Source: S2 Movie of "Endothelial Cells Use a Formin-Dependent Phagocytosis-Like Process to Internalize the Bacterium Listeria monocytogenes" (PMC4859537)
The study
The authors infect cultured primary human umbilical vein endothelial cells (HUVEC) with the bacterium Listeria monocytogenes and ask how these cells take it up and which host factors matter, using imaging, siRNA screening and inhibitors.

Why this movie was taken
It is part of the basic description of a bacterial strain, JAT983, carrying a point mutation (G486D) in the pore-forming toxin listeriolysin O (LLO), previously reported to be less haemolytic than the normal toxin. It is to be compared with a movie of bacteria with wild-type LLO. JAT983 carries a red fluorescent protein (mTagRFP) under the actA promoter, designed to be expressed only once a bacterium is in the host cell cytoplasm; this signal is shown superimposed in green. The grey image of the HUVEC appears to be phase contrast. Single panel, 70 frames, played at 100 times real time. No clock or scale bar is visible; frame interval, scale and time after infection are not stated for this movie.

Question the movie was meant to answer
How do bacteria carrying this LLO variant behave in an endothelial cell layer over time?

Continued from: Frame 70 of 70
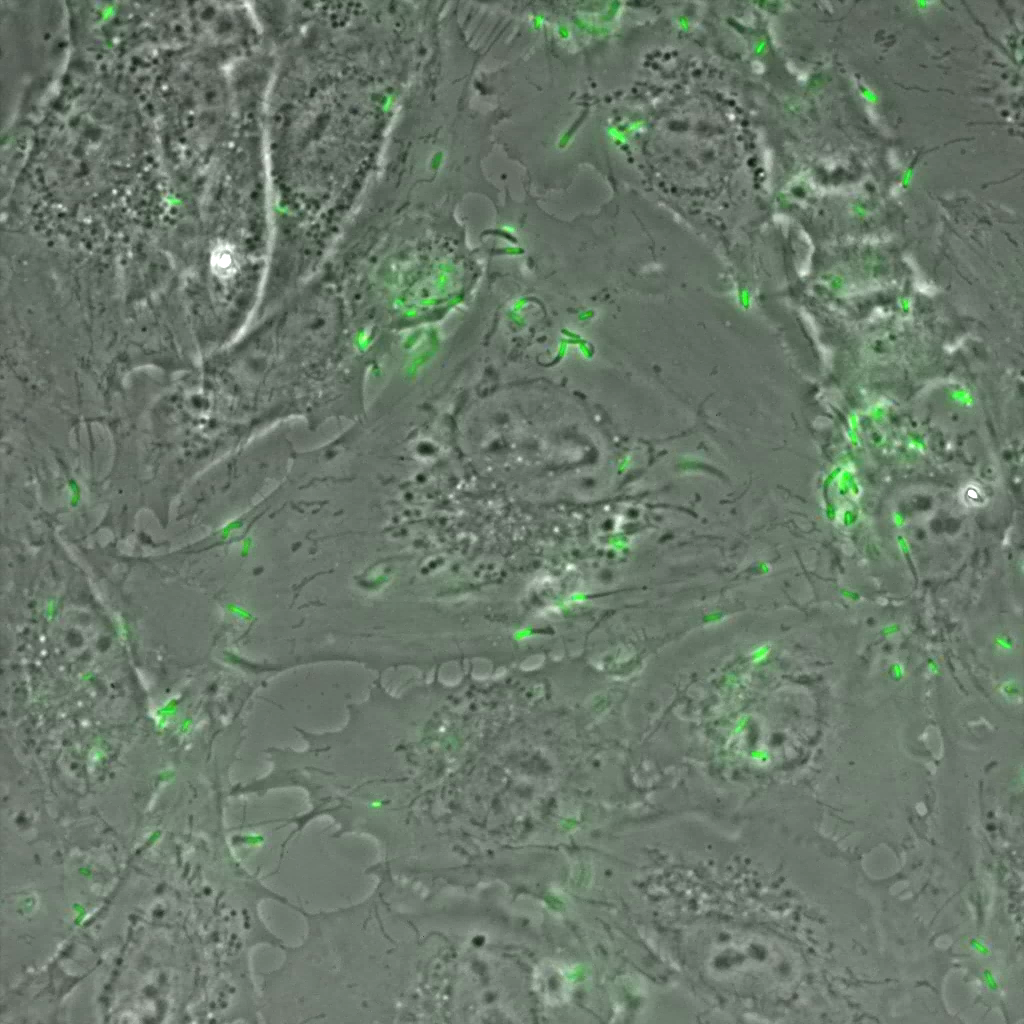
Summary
Listeria that reach the host cytosol switch on the actA promoter, and ActA then recruits host actin assembly, known from other work to act through Arp2/3 (PMC3728924), to push the bacterium. Reporter-positive LLO G486D rods are already spread across many HUVEC at frame 1, so entry and vacuole escape came earlier. By frame 6, moving rods trailing dark tails show active propulsion. From frames 11 to 18, rods leave a cluster above the central nucleus, turn independently and skirt the nuclear rim. From about frame 19 several cross the nuclear outline while staying sharp, probably through thin cytoplasm over or under it. Some rejoin the cluster (frames 24 and 45), while two others circle repeatedly at about a body length per frame. The cluster packs at frame 29 and loosens by frame 34. Rods reach host margins through frame 70, where membranes seem to deflect them. Many others barely move. Most host cells stay flat with intact nuclei, and one goes through anaphase and furrowing. Frame interval is unknown, so these stages cannot be given in minutes.

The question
Partly answered. LLO G486D bacteria occupy the cytosol, as their reporter and actin tails indicate (frames 1 and 6), and stay motile to the end (frames 29, 51, 70), while most infected hosts remain attached and intact. The mutation therefore does not abolish cytosolic access or actin-based motility. Several rods cross apparent cell borders (frames 16, 34, 57, 70), but no double-membrane protrusion is resolved and overlapping cells could mimic spread. Escape efficiency is untested because bacteria still in vacuoles should be dark. Replication is unclear, since clusters change by arrival and departure. In the companion wild-type movie the field holds far fewer reporter-positive bacteria, most nearly stationary in the stretch sampled, and most host cells there also stay flat; without matched dose and timing, this does not show what the mutation changes.

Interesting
1. Stalled bacteria with tails. Two rods below the central nucleus hold nearly the same place from frame 1 to frame 70 with dark tails attached. Actin may keep assembling against a blocked bacterium, or the tail may be unusually stable. The observation is fairly sure, the cause open. Photobleaching labelled actin would show whether the tail turns over.

2. Bacteria that run in circles. One rod makes two laps across the nuclear outline (frames 35 to 70, about sixteen frames each) and another nearly three smaller laps to its left (frames 19 to 49). The laps are well supported. A lasting asymmetry in ActA or the tail is the likeliest cause, with host structure as an alternative. Imaging labelled ActA and actin on circling and straight-running rods, in cells and in extract without a nucleus, would test this.

3. Division of a host associated with bacteria. Opposed dark bars move apart by nearly a third (frames 1 to 29) and then hold; clefts deepen from both sides and meet near frame 50, and the halves press together along a seam that persists to frame 70. Infection apparently permits anaphase and furrowing. Division is very probable; final separation, and even the bacteria being inside, are open. Chromatin and membrane labels, with uninfected controls, would test this.

